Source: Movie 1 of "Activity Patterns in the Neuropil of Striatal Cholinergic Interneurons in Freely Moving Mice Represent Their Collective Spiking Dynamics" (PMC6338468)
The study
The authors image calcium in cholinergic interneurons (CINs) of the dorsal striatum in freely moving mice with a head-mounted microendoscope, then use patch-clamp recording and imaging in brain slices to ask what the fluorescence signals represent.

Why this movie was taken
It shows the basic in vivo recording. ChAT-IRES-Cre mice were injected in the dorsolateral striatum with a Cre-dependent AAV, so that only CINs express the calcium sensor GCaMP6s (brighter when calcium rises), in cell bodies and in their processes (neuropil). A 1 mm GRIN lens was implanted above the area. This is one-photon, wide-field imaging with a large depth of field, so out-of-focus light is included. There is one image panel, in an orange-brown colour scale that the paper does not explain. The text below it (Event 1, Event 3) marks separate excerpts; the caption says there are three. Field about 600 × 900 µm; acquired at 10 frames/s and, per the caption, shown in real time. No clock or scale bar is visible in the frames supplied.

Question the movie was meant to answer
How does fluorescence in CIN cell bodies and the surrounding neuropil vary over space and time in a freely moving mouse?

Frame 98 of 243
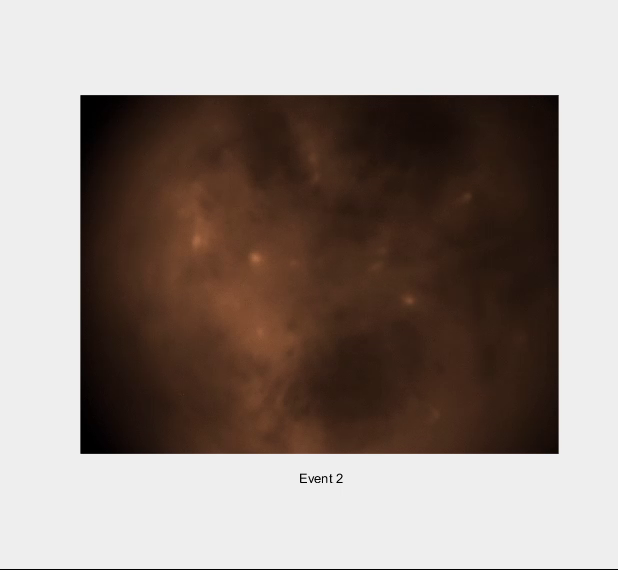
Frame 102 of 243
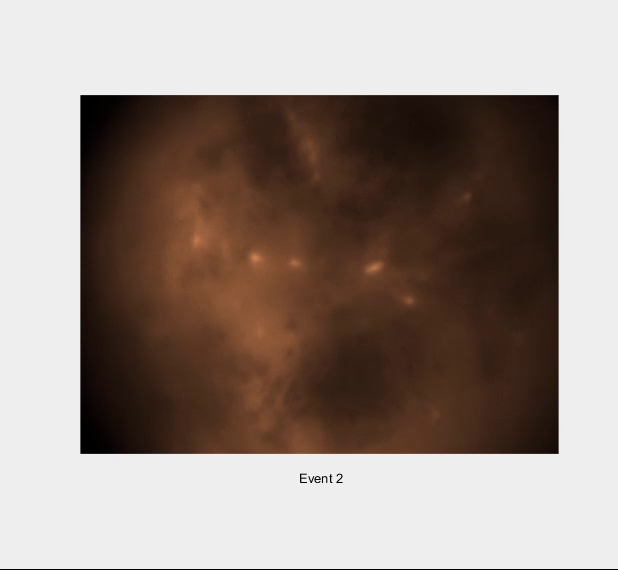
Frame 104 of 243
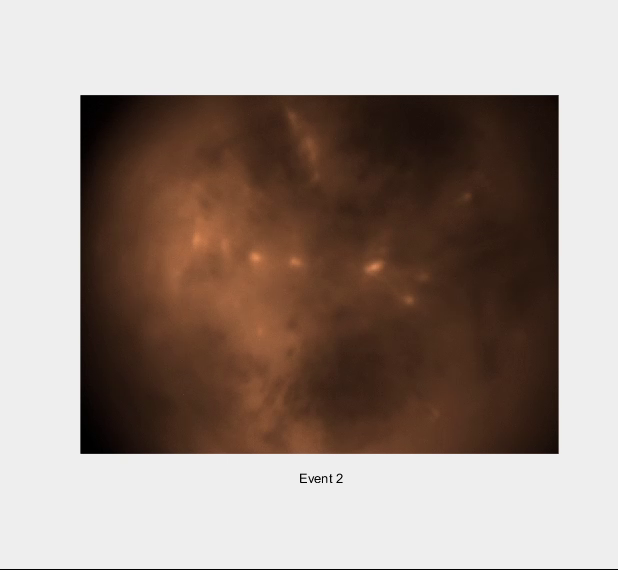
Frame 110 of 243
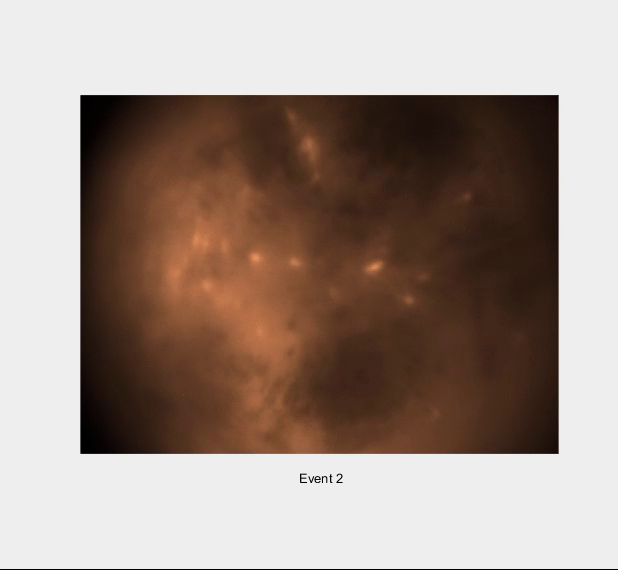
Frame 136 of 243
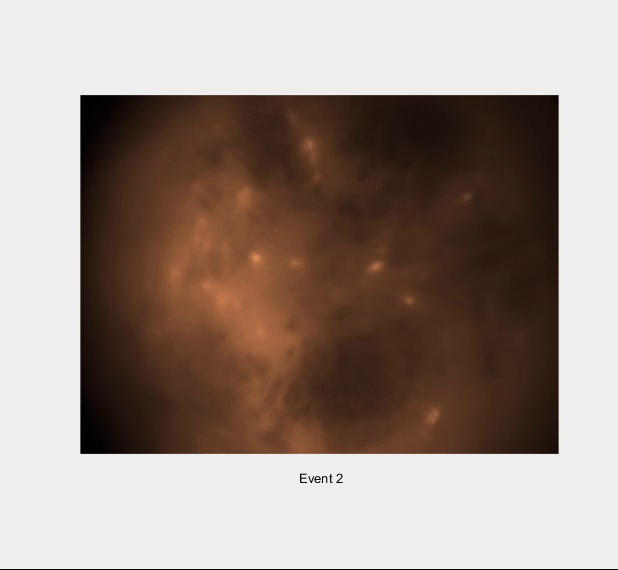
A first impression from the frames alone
The regional order of neuropil activation may reverse between events, like a moving front that changes direction. Seen: in Event 2 the haze around the outer opener soma rises from about frames 97-98. A soma farther out is strongest near frame 118, the patch below the bright soma peaks near frame 125, and a distant lower far-side cell is clear by frame 132. In Event 3 the region below the bright soma peaks first (about frames 187-194), and the upper and far-side neuropil peaks about a second later. Established: CINs have wide, overlapping arbors, and travelling acetylcholine waves have been described in striatum. Inference: each event may sweep across the field in its own direction, through sequential input or coupling across the CIN network. Each event could instead be two overlapping local bursts. A lag near one second is too long for one shared synchronous input alone, though sensor kinetics blur it.

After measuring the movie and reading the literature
Patchy bursts in succession, not a reversing front
In this one movie the glow of striatal acetylcholine cells rises in quick trains of bursts, each strongest in a different patch, so regions peak at different times without a front that turns round between Events 2 and 3.

Cause cannot be settled here: one compressed movie, three excerpts, no depth and no movement record. What can be tested is whether a front reverses between Events 2 and 3. It does not, by the rising phase.

Striatal cholinergic interneurons have wide, overlapping arbors (established), so their calcium haze sums many cells. The reader's peak times hold. In Event 2 the far-left haze peaks at frame 112 and the patch below the bright soma at 123. In Event 3, up to frame 216, the left and lower left peak at 187-188, the patch at 193, and the upper and far-right haze at 203.

The rise tells another story. In both events the upper right reaches half-height first and the patch last. Tile maps agree (rho 0.76; 0.74, p = 0.0135 against random smooth fields), and imposed sweeps are recovered correctly by this measure. Event 1 differs (rho about -0.6), although its start is degraded by compression. So order can vary, but not in the pair named.

Why do the peaks differ? Each event is a train of bursts on a slowly decaying signal. I fitted each burst on half of the pixels and scored the other half. In 18 of 18 bursts a fixed patch map did better than one plane sweep, though it has more free parameters. The patch changes: left at frame 103, lower left at 110; lower left at 186, bright-soma surround at 192, upper field at 202. A region therefore peaks on the burst in which it took most part.

Some results go against simple synchrony. In a wide window, at least 75% of tiles peak together in 10 of 13 bursts of Events 2 and 3, and in 2 of 5 of Event 1. Adding a sweep to the map helps in 5 of 18 bursts, with varying direction. Brief spread of one or two frames is thus possible; close bursts can imitate it.

The source paper describes highly synchronous bursts and suggests gradual recruitment; Figures 1-3 show no burst-by-burst maps. Its reviews mention propagating waves. The nearest paper, from the same laboratory, reports occasional directional spreading of this signal and acetylcholine waves in both directions. Patchy release without clear propagation is also known.

I conclude that patchy, successive bursts explain the peak order in this movie. Local recruitment of interneurons is inferred. Recurrence of patch order is weak: 4 of 42 map pairs.

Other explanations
1. One front per event, reversing between Events 2 and 3 (about 5%). For: summed peaks differ in order. Against: onset maps agree (rho 0.74-0.76). Event 1 against Events 2 and 3 does differ, but the start of Event 1 is compressed (most of f1-16 has 80-99% identical pixels).
2. Brief directional spread within bursts, direction varying (about 20% as the main cause; likely as a minor ingredient). For: map plus sweep gains at least 0.08 in 5 of 18 bursts, fitted delays of about 0.5-2 frames over the field with varying direction; 4-6 mm/s at f98 and f186. Against: 13 of 18 gain little; overlapping patchy bursts can imitate it; 10 Hz barely resolves it. Only plane sweeps were tested, so curved or local fronts are not excluded.
3. Out-of-focus light from somata, as a source of the patches (about 20%, not exclusive). Patches remain after a wider mask; the far-left soma rises fastest at f105 and the soma by the patch at f108, near the left (f103) and lower-left (f110) bursts. Depth blur is untested.
4. Motion, saturation or compression (under 5%). Maps from two pixel halves agree at r 0.87-1.00, though blur and coding errors could be shared.

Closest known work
Nearest: PMC10611775 (opened, passages), same laboratory. It says the cholinergic neuropil GCaMP6s signal is highly synchronised and 'at times we observed directional spreading', citing this paper and its preprint, titled 'Wave-like activity patterns...'; it measures acetylcholine waves in both directions, about 80% lateral to medial, velocity within +/-10 mm/s. Same: field-wide cholinergic events, sometimes directional. Differs: acetylcholine sensors, no account in the passages read of summed bursts shifting regional peaks.
PMC6457892 (opened, passages): interneurons synchronous at zero lag beyond 400 µm, correlation falling with distance. Differs: somata, two-photon.
PMC12711930 (opened, passages): patchy acetylcholine release 'without clear propagation', likened to a standing wave. Differs: 50 µm tiles, task-aligned, transmitter sensor.
Left as new: only that, in this movie, successive bursts within one neuropil calcium event have different patch maps, and that this produces the apparent change in peak order. Seven searches found nothing closer; the preprint itself was not opened.

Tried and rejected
Integer-frame cross-correlation: zero lag nearly everywhere, too coarse. PCA: first component 93-99%, a global mode, but does not test waves. Rank-1 fraction: simulated sweeps scored almost as high. Whole-event deconvolved lag: an imposed 10-frame sweep in Event 3 was recovered as only 3.6, so replaced by half-rise maps, which recover it. Synchrony in a +/-2-frame window: too lenient, replaced by +/-4. One-to-one match of all patches between Events 2 and 3: rejected, only 4 of 42 pairs above 0.5.

